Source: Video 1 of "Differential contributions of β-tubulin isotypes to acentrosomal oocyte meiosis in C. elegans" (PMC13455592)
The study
The authors alter which of the two germline β-tubulins, TBB-1 and TBB-2, C. elegans oocytes make, and examine the spindles, which form without centrosomes, by immunofluorescence and live imaging.

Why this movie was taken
It is the control (both isotypes present) for a photobleaching (FRAP) experiment also done in worms making only TBB-2 or only TBB-1. It shows one unarrested metaphase I spindle, filmed in utero in an immobilised adult hermaphrodite by spinning disk confocal microscopy. Green is GFP-tagged α-tubulin (GFP::TBA-2), marking spindle microtubules; chromosomes are not shown. An elliptical region at the spindle centre (midzone) was bleached with a 473 nm laser after three pre-bleach frames, so the bleach should fall near 00:03 on the printed clock. Single panel; one frame per second; clock in min:sec, 00:00 to 01:03. Scale bar 5 µm. The spindle may drift during filming.

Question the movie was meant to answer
After bleaching the middle of the spindle, does tubulin fluorescence there change over time, and if so how fast and how far?

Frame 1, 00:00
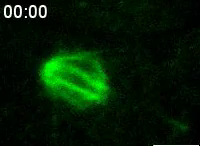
The oocyte has built a bipolar meiosis I spindle without centrosomes. In C. elegans oocytes, microtubules assemble near the chromosomes and are sorted and bundled by motors and crosslinkers until two poles form. Tomography of such spindles finds microtubules averaging about 1 µm, with pole-facing ends throughout the spindle rather than mainly at the poles (PMC8225387), so the spindle is a tiled, overlapping array rather than a set of continuous pole-to-pole fibres. Six bivalents normally sit at its middle, encased by lateral bundles.

GFP::TBA-2 is built into α/β-tubulin dimers, so its signal reports polymer mass over a dim pool of free dimers in the cytoplasm. Bleaching the midzone will mark the tubulin there. Any return of signal must come from unbleached tubulin, either dimers added by polymerisation or intact microtubules sliding in. Known sliding in these spindles is poleward (PMC8225387), so it should carry bleached polymer out of the midzone more readily than it refills it. With both TBB-1 and TBB-2 present, this is the reference rate.

The spindle is still unbleached and well organised, roughly 7–8 µm long. Bundles run continuously through the midzone between the poles, and the dark gaps between them are probably where unlabelled bivalents exclude microtubules. One pole is compact and densest in tubulin; the other is broader, with bundles ending in separate bright foci, perhaps because it is less tightly focused or tilted out of the focal plane.

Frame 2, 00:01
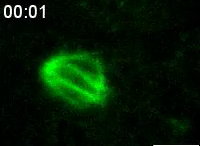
The metaphase spindle holds its architecture over this second. The compact, tubulin-dense pole, the broader opposite pole and the lateral bundles between them all persist, and the midzone has not yet been bleached. This stability is expected of a steady state: individual microtubules can be growing, shrinking and sliding while the bundles they make up keep their positions, so an unchanged outline says nothing yet about turnover.

The small differences lie within the bundles. The central one now fades before it reaches the compact pole, and the tubulin-poor spaces beside it look slightly more open. Loss of polymer is possible, but a slight tilt or focus shift of the spindle in the living worm is more likely, since the whole outline also shifts slightly. Such movement matters for the coming measurement, because bundles leaving or entering the focal plane could mimic loss or recovery of GFP::TBA-2.

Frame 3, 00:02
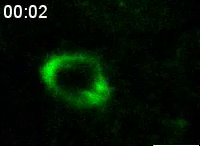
The laser has now erased the GFP::TBA-2 signal from the middle of the spindle, a second earlier on the clock than expected. The central and lower bundles lose their midzone stretches together, leaving about 11% of the earlier signal there and bright stubs at the broader pole. The poles keep most of theirs, roughly 85% at the compact one and nearly all at the broader one, but the outer flanks lose some 35–45%, so the laser reached beyond its darkest zone. A loss this abrupt, deepest in an ellipse about 4 by 3 µm, fits bleaching rather than drift or spontaneous depolymerisation.

The microtubules themselves are probably still there, carrying tubulin that no longer fluoresces. The poles keep their positions and the spindle neither collapses nor springs apart, which argues against gross laser damage, although local severing cannot be excluded. The spaces between bundles have darkened too, as expected if the beam also bleached out-of-focus microtubules and nearby free dimers. The imaged section has lost over a third of its fluorescence, so recovery will draw on a spindle that is partly bleached as a whole.

This is the starting point for recovery: brighter polymer borders the dark zone, and no refilling can be judged yet.

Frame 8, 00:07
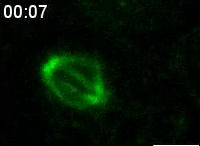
The spindle is already rebuilding its midzone with fluorescent tubulin within five seconds of the bleach. GFP::TBA-2 first returns as a faint haze in the dark ellipse, then resolves into thin bundles running along the pole-to-pole axis. The midzone climbs from about 11% to about 40% of its pre-bleach signal, so recovery is only partial.

The pattern favours polymer turnover. Signal rises along much of each bundle's length, and nothing advances inward from the poles. At the compact pole the edge of the unbleached polymer instead retreats poleward by about 0.4 µm. Poleward sliding carrying bleached polymer outward would do this, and is known here at about 8.5 µm/min (PMC8225387), though a tilt could contribute. Sliding in that direction cannot readily refill the centre. Fluorescent dimers probably diffuse in, then join growing ends of many short microtubules scattered through the bundles. The return of bundles in an intact bipolar outline also argues against severing.

Both poles dim meanwhile, while the signal of the whole section stays nearly level. The midzone's early gain is thus matched by loss elsewhere, as expected if polymer throughout the spindle exchanges with a shared, partly bleached pool; imaging bleach or a focus shift could contribute.

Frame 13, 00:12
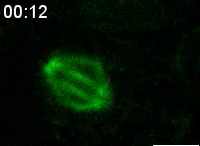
Within about ten seconds of the bleach, microtubule turnover has restored much of the midzone's visible bundle structure. Two central bundles brighten fairly steadily over these five seconds, sharpen, and now approach the brightness of the spindle's flanks. The midzone passes half of its pre-bleach signal at about 00:09 and reaches about 65%. The gaps between the bundles stay dark, so the returning GFP::TBA-2 is mostly in polymer rather than free dimers, and these gaps probably still hold the bivalents.

The central bundle brightens strongly in its middle while a dimmer stretch still separates it from the compact pole. Filling from the middle rather than from the bright poles favours local growth and nucleation. It does not exclude poleward sliding, which would also leave bleached polymer between the refilling middle and the pole. Other work on C. elegans oocyte spindles measures recovery half-times at the spindle centre of about 5 s (PMC8225387) to 12 s (PMC11398696), so this speed is in the known range.

The foci at the broader pole fade and the bright patch at the compact pole shrinks, as expected if polar tubulin also exchanges with the shared, partly bleached pool. A slight drift or tilt could contribute, particularly to the brighter lower flank.

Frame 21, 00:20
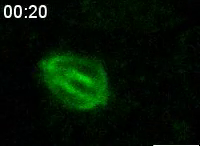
The midzone microtubules have largely rebuilt their fluorescent lattice about 18 seconds after the bleach. The two central bundles keep gaining GFP::TBA-2, most clearly from about 00:15, and their middle stretches now rival or exceed the poles; the midzone is back to about 85–90% of its pre-bleach signal. The section as a whole also begins to brighten, so fluorescent dimers are probably now arriving from the wider cytoplasm as well as from the poles. The central bundle's bright segment stays near the spindle middle, with no clear drift toward either pole. That favours exchange in place by growth and nucleation of short microtubules, although opposed sliding within overlapping bundles could also leave the bright segment centred.

The dark, lens-shaped gap between these bundles persists, probably a bivalent held between lateral bundles.

The compact pole keeps dimming, to about half its pre-bleach signal, and the broader pole's foci blur into a smoother, rounder edge. Exchange with the partly bleached pool and poleward arrival of bleached polymer could explain the compact pole's steady loss. The outline also changes over a few seconds, so the spindle has probably tilted or shifted focus. Some of the midzone's brightness may therefore be bundles entering the focal plane, and recovery is not necessarily complete.

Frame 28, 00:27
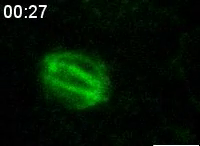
The midzone bundles now look like the rest of the spindle, with no sharp bleached ellipse left about 25 seconds after the bleach. The midzone's rise slows sharply: it reaches about 90% of its pre-bleach signal by 00:23 and then holds near 85–90%, while the section as a whole still brightens slightly. Until about 00:22 the central bundle is brightest in a short middle segment. From about 00:24 it and the bundle below it lengthen into nearly continuous strands that meet in a bright focus at the broader pole. The dimmer stretch before the compact pole also narrows. Microtubule exchange along the bundles probably continues, but these changes look mostly like a change of view: the dark gap lengthens, the lower flank dims and both poles sharpen within about three seconds, as expected if the spindle rolls or shifts focus.

The compact pole regains a small bright focus, but the pole region as a whole is still only about 55% of its pre-bleach brightness after a steady fall. Tilt may blur and sharpen the focus, while exchange of polar tubulin with a partly bleached pool remains a good explanation for the lasting loss. The gap stays tubulin-poor, consistent with a bivalent flanked by bundles. The spindle remains bipolar, with no sign of anaphase shortening.

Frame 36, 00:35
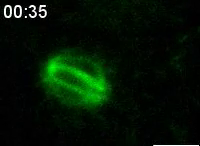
The metaphase spindle again has a fluorescent bundle running unbroken from pole to pole, about half a minute after the bleach. The dim stretch between the central bundle and the compact pole closes between 00:28 and 00:30. Local polymerisation could have filled it, but this bundle already faded there before the bleach, and the closing coincides with the bundle taking on a more bowed shape. More of it has therefore probably come into focus, so I would not count this as extra recovery.

The bundle below thins and dims at the same time, while the compact pole brightens. At the broader pole, the shared focus resolves by 00:34–00:35 into a bright end of the central bundle and a more diffuse patch below. Opposite changes in neighbouring bundles fit a small roll better than a spindle-wide change in turnover, though local remodelling is possible. Turnover presumably continues, but with bleached and unbleached tubulin now mixed, it leaves little visible trace. The tubulin-poor gap and pole spacing persist, consistent with continued metaphase.

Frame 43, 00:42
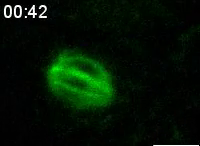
The metaphase spindle keeps its bundled, bipolar architecture about 40 seconds after the bleach, and GFP::TBA-2 shows no further clear rise in the midzone. This fits recovery that has slowed or levelled off, with exchange continuing between similarly labelled polymer and dimer pools, though movement and imaging bleach could hide a small residual gain.

The upper lateral bundle becomes a distinct arc joining both poles, enclosing a second tubulin-poor gap beside the central bundle. This gap is probably another bivalent ensheathed by microtubules, as is known for these spindles, although the chromosomes are unlabelled. The arc has more likely rotated into focus than newly assembled.

The central bundle's link to the compact pole fades around 00:38 and is back by 00:40, while that pole's bright focus peaks and then dims. So quick a reversal suggests a focus shift, supporting the earlier decision not to count the closing of that stretch as recovery. Spindle length changes little, with no sign of anaphase.

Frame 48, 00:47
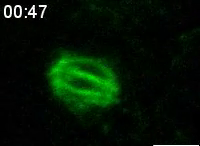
The metaphase spindle keeps its bundled lattice about 45 seconds after the bleach while it turns as a whole. Its bundle axis swings by about 8° between 00:42 and 00:44, completing a turn begun just before, and then holds while the spindle drifts slightly. The lower central bundle, which had thinned earlier, brightens from about 00:43 into a sharp strand closing off the tubulin-poor gap. The flank outside it brightens slightly too, and the gap deepens. New polymer could contribute, but one side of the spindle gaining signal and sharpness during a turn, while midzone brightness overall stays level, fits a roll or focus shift, and I would not count it as late recovery.

The compact pole loses its single focus by about 00:46, and its GFP::TBA-2 spreads along a wider edge where the arc and central bundles converge. Bundle ends there probably spread over a broad area, so the contrast I drew between a compact and a broader pole now looks partly dependent on viewing angle.

Both gaps persist, consistent with bivalents still held between bundles. The spindle appears slightly longer, perhaps lying flatter in the focal plane; this is not the shortening known to begin anaphase in these oocytes.

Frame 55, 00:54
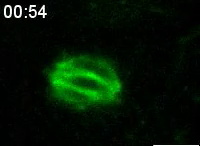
The metaphase spindle keeps its bipolar lattice about 52 seconds after the bleach, and its bleached midzone still matches the rest in GFP::TBA-2. The central bundle stays brightest near mid-spindle, with no steady shift toward either pole. Midzone signal edges up from about 84% to about 92% of its pre-bleach level, and the whole section brightens a little with it. Continued arrival of unbleached dimers could do this, but so could the spindle settling into focus; imaging bleach would have the opposite effect.

What changes most is the bundles' geometry, while the spindle axis holds its direction. The lower central bundle strengthens until it nearly equals its neighbour, and the two gradually bow around the tubulin-poor gap, now about 3.5–4 µm long and 1 µm wide. Meanwhile the upper arc dims. The gap is longer than a single bivalent of about 2–2.5 µm, so it could hold one lengthwise together with chromosome-free space. With no swing in the axis, a roll about that axis or a focus shift remains possible, but local bending and new assembly cannot be excluded.

The once-compact pole resolves into at least two bright patches by 00:54, suggesting that bundles end in several foci, as is plausible for a pole built without a centrosome. Length stays near 7–8 µm, with no sign of anaphase onset.

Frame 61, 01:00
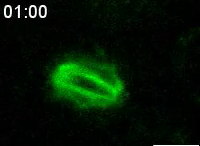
The metaphase spindle turns again while its bundles stay linked at both poles, now about 58 seconds after the bleach. Its axis swings by about 7°, mostly after 00:56 and back toward its earlier direction. The outer part of the lower flank fades and the arc stays faint, leaving the two central bundles as a loop. Tilt or drift in the worm probably explains this. In these oocytes, rotation before anaphase is known to come with shortening, but the spindle here does not shorten.

From about 00:57 the central bundles draw together at the once-broader pole into a bright focus, while patches at the once-compact pole merge into a wide cap. The poles' apparent focusing has thus swapped, so my early contrast between them mostly reflected viewing angle.

The tubulin-poor gap tapers toward that focus but keeps its length of about 4 µm, still too long for one bivalent alone, so its outline is weak evidence for what it holds. The bleached midzone remains indistinguishable from its surroundings in GFP::TBA-2 and is now within about 5% of its pre-bleach signal. Both poles and the section as a whole brighten too, so the late rise is not specific to the bleached zone, and a focus shift could explain it as well as further supply of unbleached dimers.

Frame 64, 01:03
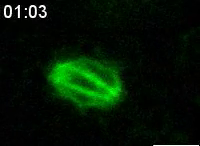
The metaphase spindle ends the movie as a bipolar cage of bundles about 8 µm long, with no sign of anaphase about a minute after the bleach. Over these three seconds the upper arc and lower flank return as distinct strands outside the two central bundles, leaving tubulin-poor spaces on both sides of the central gap. Such quick reappearance supports the earlier reading that they had left focus rather than depolymerised. The spaces could hold bivalents, but without a chromosome marker that stays a guess.

The midzone bundles remain as bright in GFP::TBA-2 as their surroundings, and the midzone is back at about its pre-bleach signal. With both isotypes present, most recovery came within about 20 seconds, largely in place, which favours rapid exchange of short microtubules over refilling by sliding. A single-exponential fit, following the spindle's movement but not correcting for bleaching, gives a half-time of about 6–8 s, close to published values for the centre of these spindles (about 5 s, PMC8225387; about 12 s, PMC11398696). The midzone held near 85–95% from about 00:20 to 00:50 before its last rise. The final few percent are uncertain, because the spindle brightened as a whole late on and moved through focus, so this recovered fraction is an estimate from one spindle.

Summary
The oocyte has a bipolar metaphase I spindle without centrosomes, with bundles of microtubules, known from other work to be short, running between two poles. The movie tests how fast tubulin in these bundles is replaced. At 00:00–00:01 the bundles cross the midzone. By 00:02 the laser has cut midzone GFP::TBA-2 to about 11% and dimmed the flanks, while the poles stay in place, so the polymer probably remains but is dark. Thin bundles are fluorescent again by 00:07, approach the flanks by 00:12 and rival the poles by 00:20. Signal returns largely in place. No front advances from the poles; at the compact pole the unbleached edge even retreats poleward by about 0.5 µm over some 6 s, as poleward sliding would produce. Rapid growth and nucleation of short microtubules therefore probably refill the midzone. The whole section stays nearly level until about 00:10 while the compact pole dims, so tubulin is probably shared within the spindle before fresh dimers add to it. Later the bundles mostly trade prominence as the spindle axis swings by about 12° (00:40–00:44) and back (00:56–01:03). Length stays near 7–8 µm and no anaphase begins by 01:03, so the spindle keeps its form while its tubulin turns over within seconds.

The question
Yes, midzone fluorescence changes: it returns quickly and extensively. Followed as the spindle moves, it rises from about 11% of its pre-bleach level (00:02) to 40% (00:07), 65% (00:12) and 87% (00:20), holds near 85–95% until about 00:50, and is close to 100% at 01:03. The half-time is about 6–8 s, within the range published for the centre of these spindles (about 5 s, PMC8225387; about 12 s, PMC11398696).

The movie answers clearly that recovery is fast and nearly complete, but the exact rate and final fraction remain estimates. Bundles move through focus, the pool was partly bleached, and the whole spindle brightens late on, which could be focus or further dimer supply. One control spindle also cannot show any isotype effect.

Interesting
1. The central bundle refilled from its middle while a dimmer stretch still separated it from a pole (00:12–00:20). Microtubules may be nucleated within bundles. Severing by katanin could seed them, but reducing katanin activity lowered the recovered fraction without clearly changing its rate (PMC8225387). Moderate confidence, because focus shifts and poleward sliding contribute. Test: track EBP-2 comets, photoactivate tubulin to measure sliding, and acutely inhibit katanin.

2. The bundles returned in much the same arrangement around a persistent tubulin-poor gap (00:00, 00:27, 01:03). Crosslinkers or chromosomes may template the pattern while tubulin exchanges. At 3–4 µm late in the movie, the gap is longer than one bivalent. Moderate confidence for persistence, low for the cause. Test: add a histone marker, image volumes, and bleach tubulin and a crosslinker separately to compare their turnover.

3. The compact pole, although not the target, fell steadily to about half its pre-bleach signal by 00:25 before partly regaining it. Polar tubulin probably exchanges with a shared, partly bleached pool, and poleward sliding may bring bleached polymer to it. Moderate confidence for the dimming, low for the cause, since tilt contributes. Test: bleach narrow stripes beside the midzone and follow them, measure the poles against an unbleached control, and mark the poles with ASPM-1 in 3D.

